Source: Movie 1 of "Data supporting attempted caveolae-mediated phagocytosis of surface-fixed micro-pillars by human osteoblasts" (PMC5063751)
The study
The authors examine how human MG-63 osteoblast-like cells interact with a titanium-coated surface carrying regular micro-pillars (5 µm length, width, height and spacing), and compare this with cells given free 6 µm particles. They look at the cytoskeleton and at caveolin-1, a structural protein of caveolae.

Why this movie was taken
It covers the early period after cells are seeded on the pillared surface (P-5×5). Cells express GFP-actin, delivered by a baculovirus vector, shown here in grey; no knockdown or particle treatment is described for this movie. Cells were allowed to attach for 15 min, then the array was turned over, so they hang upside down in medium, held only by adhesion. Inverted confocal microscope, 20× objective, 37 °C and 5% CO2. Single panel, one image every 10 min; the printed clock runs from 0.0 to 5.7 h (the methods state 7 h of recording, the caption 6 h). Scale bar 50 µm.

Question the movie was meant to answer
How do the cells and their actin behave on the micro-pillared surface during the first hours after seeding?

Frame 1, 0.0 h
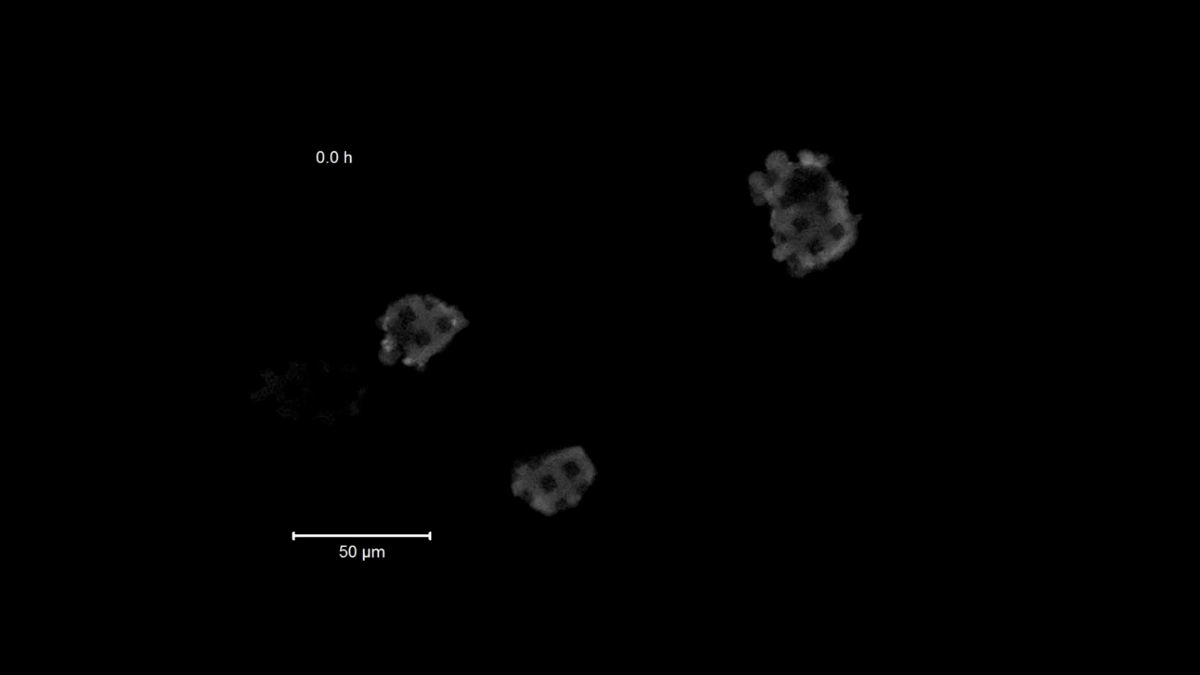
MG-63 osteoblast-like cells are starting to settle on a titanium-coated field of 5 µm pillars, held upside down only by their own adhesions. Normally, integrins of such cells bind surface-adsorbed proteins, actin polymerisation pushes out lamellipodia, and myosin II tensions filaments into stress fibres anchored at focal adhesions. Pillars interrupt the flat area available for this, so the movie tests whether the cells spread over them, sink between them, or handle each pillar as an object to be enclosed. GFP-actin reports monomers as well as filaments, so brightness alone is not filament assembly.

At this point the cells are attached but barely spread: three clear cells span only about 25–45 µm, with diffuse actin and no resolvable stress fibres. Their cytoplasm already reaches down between the pillars, which appear as regularly spaced, roughly 5 µm gaps in the actin signal. The larger gap in the biggest cell is probably its nucleus, which excludes most actin. Rounded lobes at that end look like blebs, where pressure pushes out membrane poorly held by cortex; these are common in early spreading, though stress or damage could also produce them. A fourth, very faint cell probably expresses little GFP-actin or lies out of focus.

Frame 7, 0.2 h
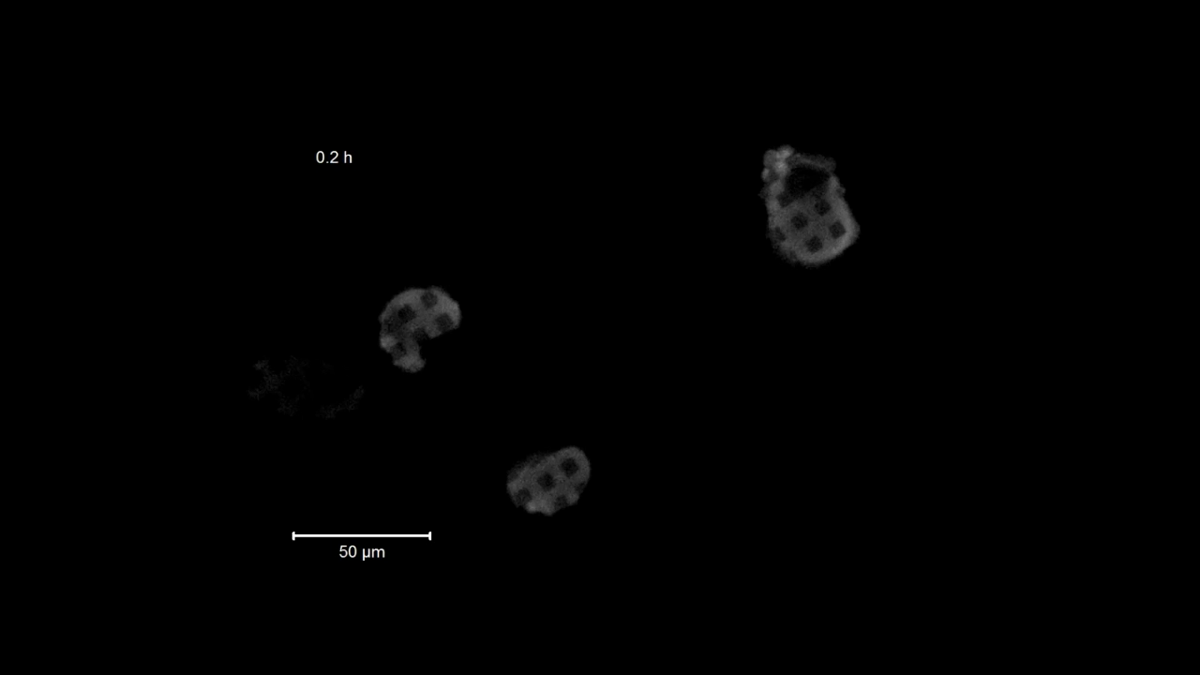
The cells are shifting from ragged, bleb-rich margins to smoother edges, while still barely spreading. In the largest cell the lobes have shrunk to a small cluster beside the presumed nucleus, and its opposite end now has a smooth, rounded actin rim. This fits cortical actin re-forming beneath the blebs and lamellipodium-like protrusion taking over, and it makes lasting damage less likely, though one image per 10 min cannot resolve individual bleb cycles.

The middle cell is remodelling asymmetrically. It has extended on one side so that another pillar is enclosed, while its opposite flank has withdrawn into a deep notch, leaving a short arm. The pillars barely moved, so this is edge movement rather than drift. Probably myosin II pulled in a weakly attached margin between firmer adhesions.

The lowest cell mainly rounded its corners. Pillar gaps look squarer and clearer, suggesting closer moulding of cytoplasm around pillars, although a small focus change could contribute. Actin remains diffuse, without resolvable stress fibres or actin rings around pillars.

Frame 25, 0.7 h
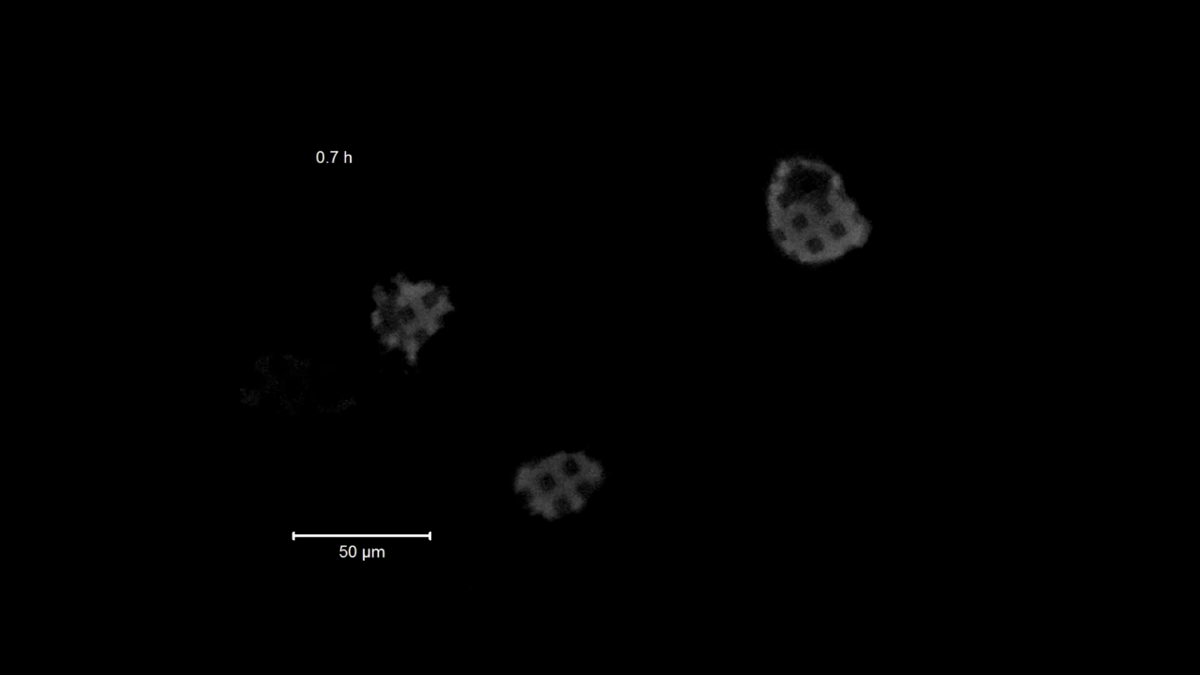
The cells are still remodelling their edges rather than spreading, and in the two smaller ones the pillar grid now shapes the margin. The earlier trend towards smoother edges held only in the largest cell, which has lost its blebs and carries a thin actin rim around the presumed nucleus, as expected of a restored cortex. It also pushes a short lobe past a pillar on one flank.

The middle cell first drew its arm into a thin strand, leaving faint remnants that resemble retraction fibres still stuck to the surface. Its smooth outer arc then broke up within the last 10 min or so into stubby projections, some beyond the old edge and others separated by new indentations. Probably contraction pulls in unsupported membrane while adhesions or protrusions persist in the grooves.

The lowest cell becomes scalloped, advancing a few micrometres at one end and withdrawing at the other against stationary pillars. Stress fibres and pillar-associated actin rings remain unresolved.

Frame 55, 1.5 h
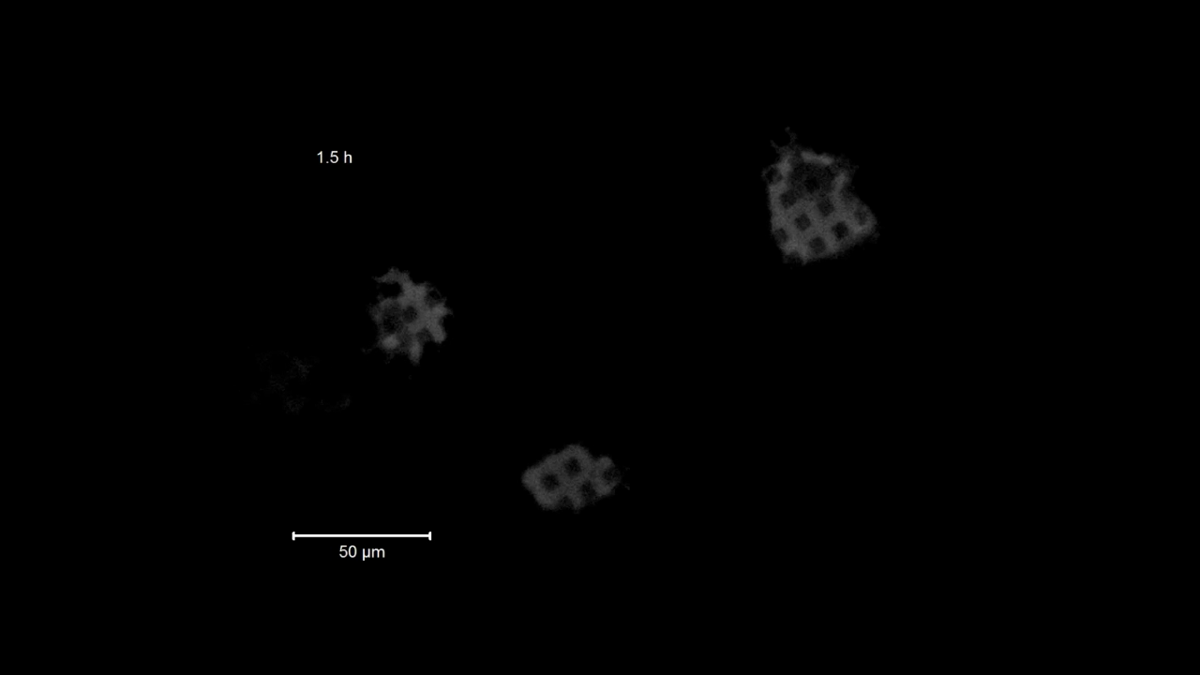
The cells are now exploring along the grooves and wrapping individual pillars, and the largest has begun to spread. It has changed from rounded to angular, taking in further pillars along its flank. From about 1.2 h its nuclear end sends out thin processes, one of which loops around a pillar and another curves into open space. Probably actin-driven protrusions follow the groove floor or pillar walls and meet on the far side, while contraction straightens the margins between adhesions.

The lowest cell advances by about one pillar, its end arms flanking and then largely enclosing it, while the opposite end withdraws slightly. The middle cell gains little area: its tail thins, then retracts by 1.3 h, as a curved arm reaches around a pillar elsewhere.

Actin has filled part of the gap I called the nucleus, so some of it was probably cytoplasm not yet down at this focal plane. The loops are cell processes; neither actin enrichment around pillars nor stress fibres is resolved.

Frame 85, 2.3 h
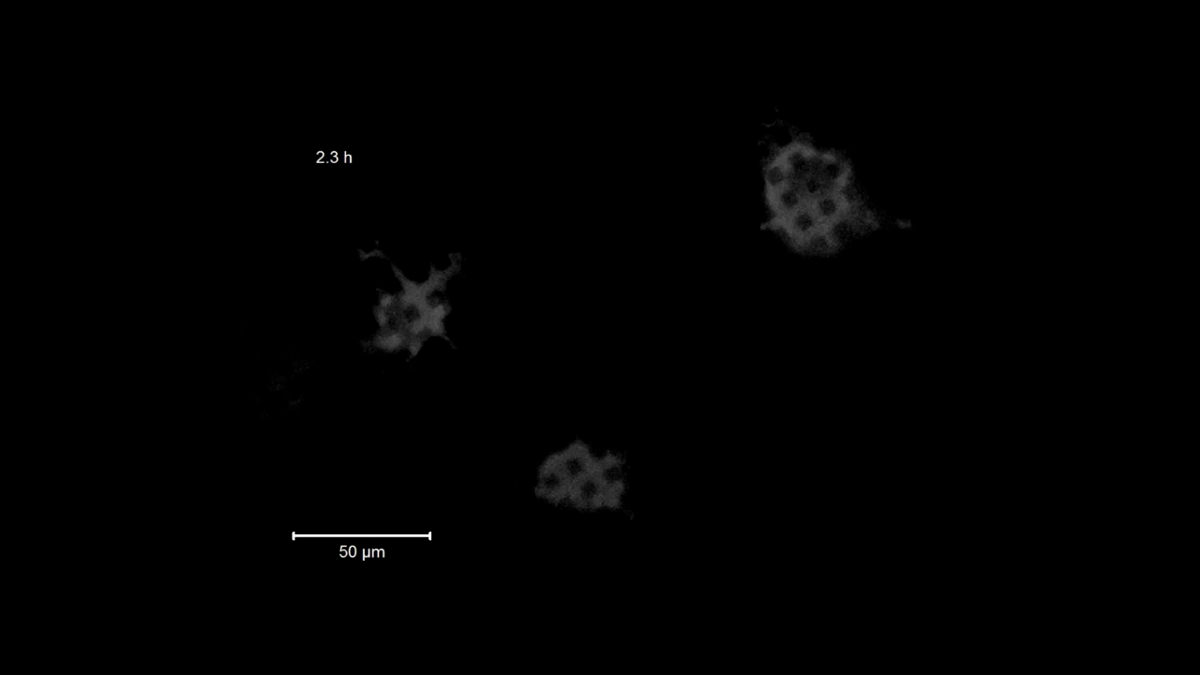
The middle cell is now becoming branched, feeding long arms into the grooves while its body stays put. The hook around a pillar noted at 1.5 h opens out into two diverging arms, reaching about 20 µm by 2.3 h. They run roughly along the grooves, and one thins and bends sharply near its tip, as if steered at a groove crossing. Probably actin extends the tips while tension narrows the shafts. An arm on the opposite side lengthens until 1.8 h, then mostly withdraws, suggesting weak anchorage.

The largest cell converts its thin loop into a broad cytoplasmic collar enclosing that pillar. Distinct pillars also appear within the presumed nuclear zone, but its grooves still carry only about 60% of the GFP-actin signal of the neighbouring cytoplasm, up from about 50% at 1.5 h. Some cytoplasm has probably settled there beneath a nucleus that stays in place. Its opposite flank blurs, perhaps from lifting or focus, and sends out a fine, interrupted process.

The lowest cell creeps, withdrawing about 4 µm at one end while broadening slightly at the other. Stress fibres and pillar-specific actin rings remain unresolved.

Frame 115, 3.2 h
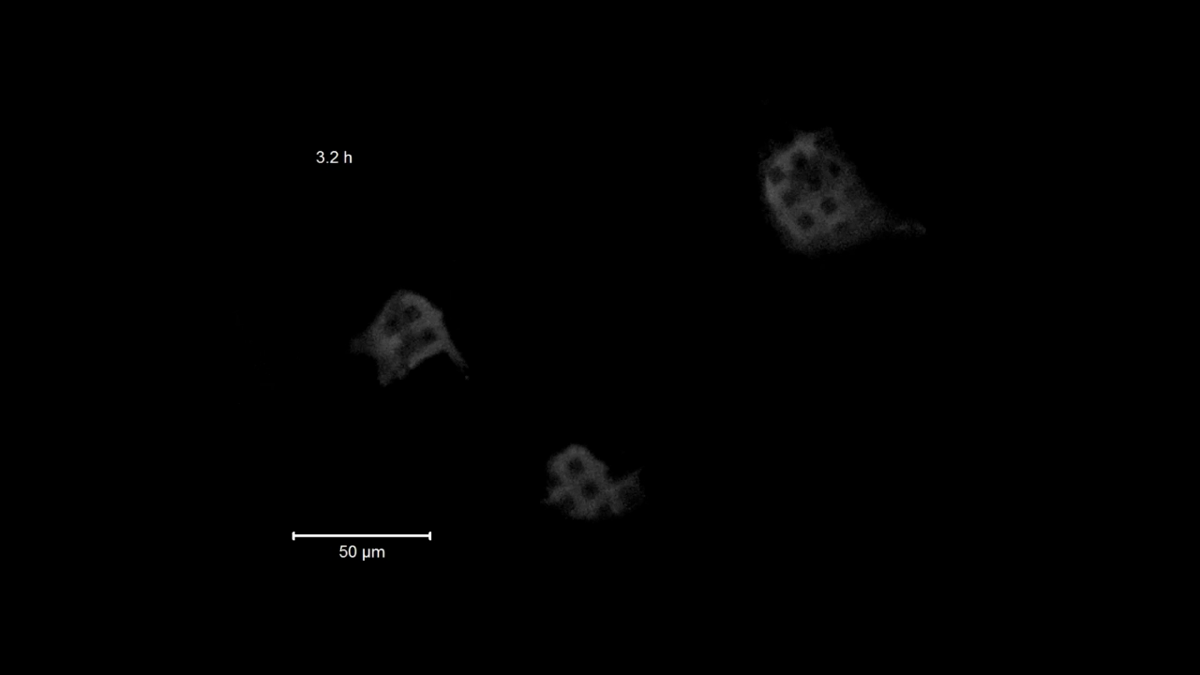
The middle cell has reversed its outgrowth. Its long arms thin, and the longer one collapses into a stub between 2.7 and 2.8 h; both are gone by 3.2 h, leaving a smooth convex margin. Meanwhile the opposite side sends processes about 10 µm further out, and the body follows. Probably contraction pulled in weakly anchored arms while new adhesions held elsewhere. Between two of the new corners the edge now curves inward, with a brighter GFP-actin band that suggests a tensioned bundle, though thicker cytoplasm could look similar.

The lowest cell shows that pillar enclosure is reversible: pillars at both ends become open notches by 2.8 h. It then extends one arm beyond its old edge, beside the next pillar, while the other end withdraws, giving slow, stepwise displacement.

The largest cell broadens its blurred flank into a tapered extension continuous with the once-interrupted process, so it is spreading there, not simply lifting. Its nuclear zone keeps filling slowly, to about two thirds of the neighbouring GFP-actin level, yet stays visibly dimmer, which fits a nucleus still lying over the grooves. The very faint fourth cell fades below detection by about 3.0 h; a modest focus change or withdrawal from this level could do that in so dim a cell.

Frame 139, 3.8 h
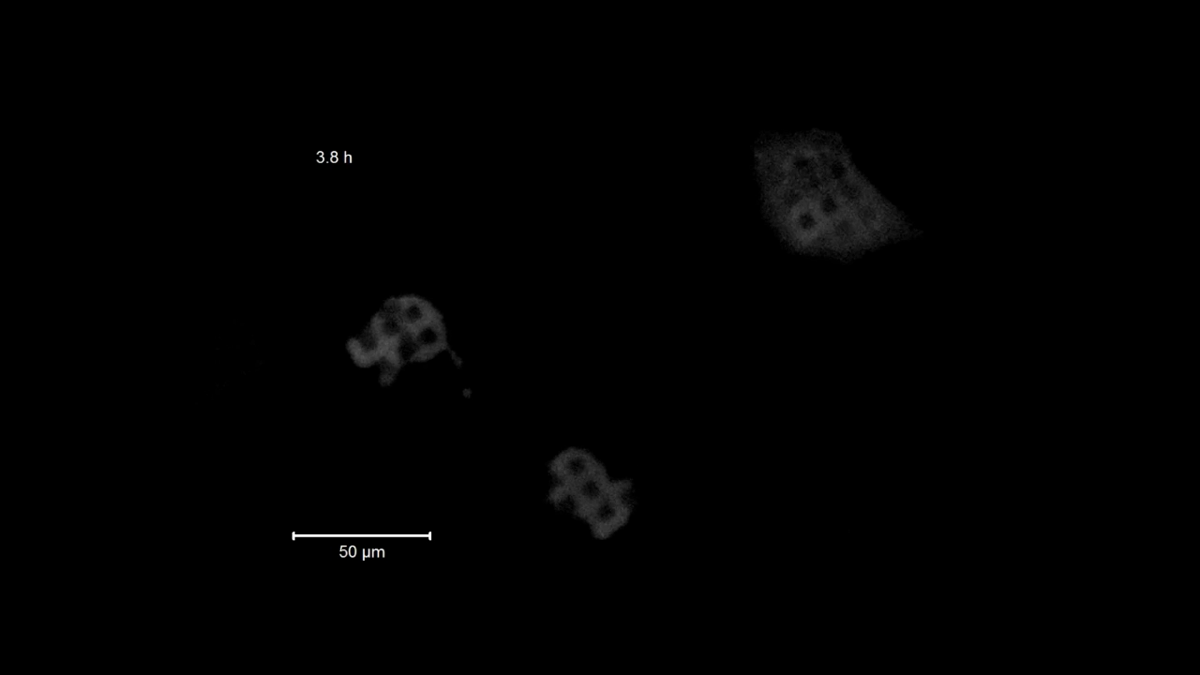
The three cells now diverge: the largest flattens, the lowest advances by wrapping a pillar, and the middle one loses a distal anchor. The largest cell's edges fill out into a straight-sided polygon, its footprint growing from about 1,340 to 1,580 µm². Its actin looks dimmer, but the total signal is nearly unchanged, so the same GFP-actin is spread over more surface rather than bleached. Pillar gaps also fade in this cell alone, so local lifting or a tilted focal plane could contribute. At 3.8 h one pillar carries a brighter GFP-actin halo, a first hint of local enrichment, but it could be thicker cytoplasm.

The middle cell's thin arm first lengthens slightly, then beads. By 3.5 h its tip is a blob that stays put while the shaft shortens, ending about 10 µm apart; probably an adherent fragment or one held by an unseen tether. The inward-curved band turns convex, so tension there has probably eased. Opposite, thick, actin-rich lobes curl around a pillar.

The lowest cell encloses the next pillar by 3.7 h, lining up three, and pushes about 7 µm past its old edge while a side arm shortens.

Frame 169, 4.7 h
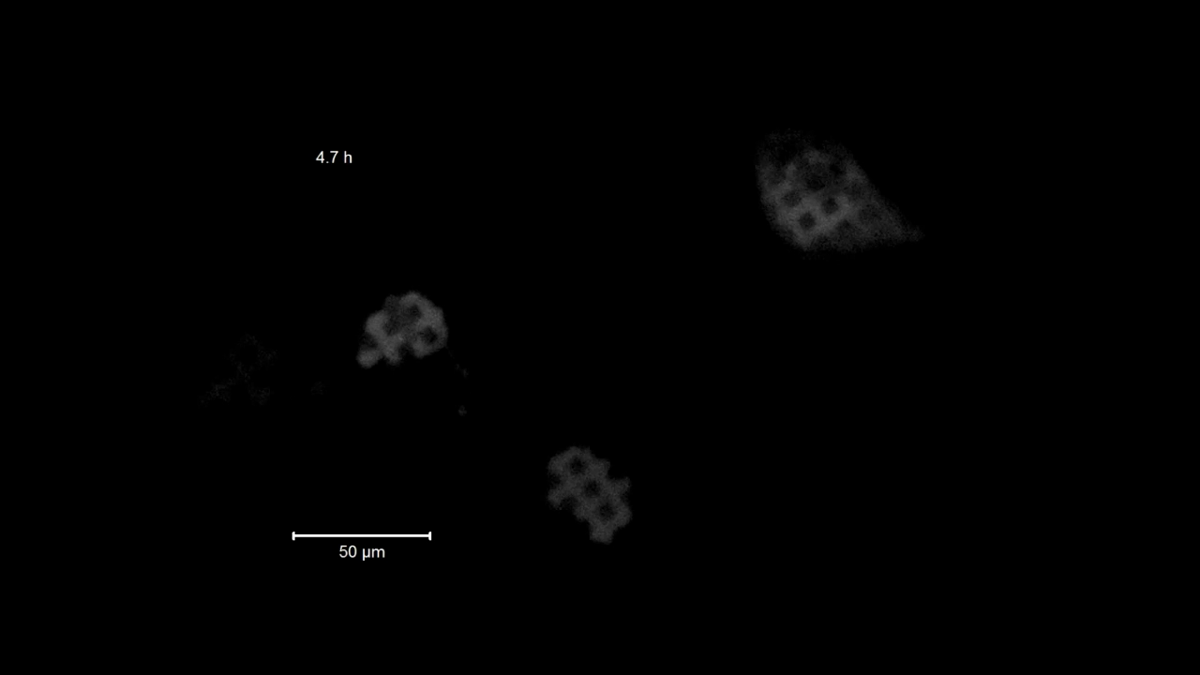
The largest cell now recoils before spreading again. Its footprint falls from about 1,580 µm² at 3.8 h to 1,280 µm² at 4.3 h, then recovers slightly, to about 1,360 µm² by 4.7 h. The margin at the presumed nuclear end thins and withdraws by about 5 µm while the tapered end holds. Total GFP-actin barely changes but becomes stronger in the grooves around several central pillars, so cytoplasm has moved inward, probably under myosin II tension. The nuclear zone, never fully lost, sharpens and gains a patchy brighter border by 4.3–4.5 h. A local focus change could contribute. The halo noted at 3.8 h now merges with this network, so pillar-specific enrichment looks less likely.

The middle cell compacts as its two lobes shorten by about 4–7 µm. Its thread breaks into faint remnants; the distal one holds until 4.2 h but by 4.7 h lies about 7 µm farther out, so my firmly adherent fragment now looks doubtful.

The lowest cell keeps three pillars enclosed and squares off into short arms along the grooves. The very faint fourth cell, undetectable for most of the last hour or more, returns at 4.0 h around a pillar-like gap, roughly 15 µm from its earlier centre; it moved, or different parts are now in focus. Stress fibres remain unresolved.

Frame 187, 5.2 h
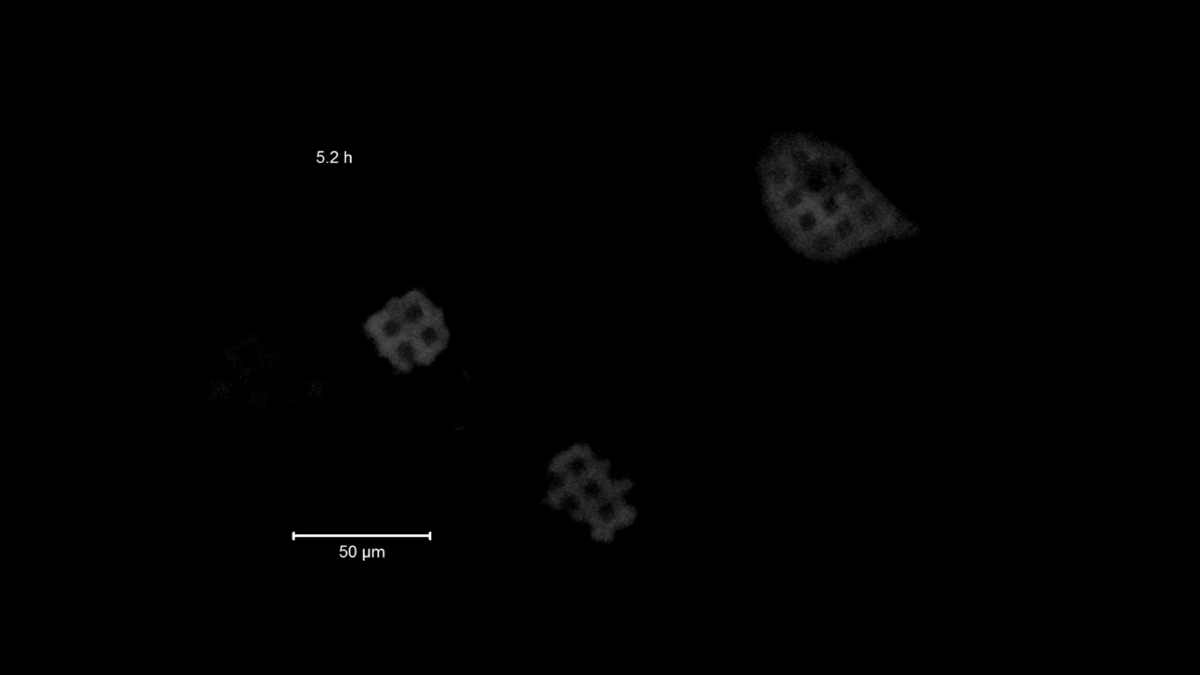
The two smaller cells are closing their edges around neighbouring pillars, making compact, grid-shaped bodies. The middle cell first pulls in its outermost lobe, then by 5.0 h extends an arm past a pillar sitting in an open notch; by 5.2 h cytoplasm largely closes the outer side, giving a two-by-two block of pillars. The lowest cell nearly closes a side notch the same way, adding a fourth pillar beside its row of three. Probably actin protrusions follow the grooves around a pillar and meet, while contraction withdraws unsupported lobes.

The largest cell regains the ground it lost: its footprint rises from about 1,360 to 1,610 µm², back to the 3.8 h level. One flank advances about 4 µm while its tapered tip shortens slightly. GFP-actin becomes more even and more pillars emerge, consistent with cytoplasm flowing back outward and into the grooves, though focus could contribute. A broader dim area persists at the presumed nuclear end.

The distal remnant fades and shifts another 6 µm or so outward, further weakening my firmly adherent reading. Neither stress fibres nor pillar-specific actin rings are resolved.

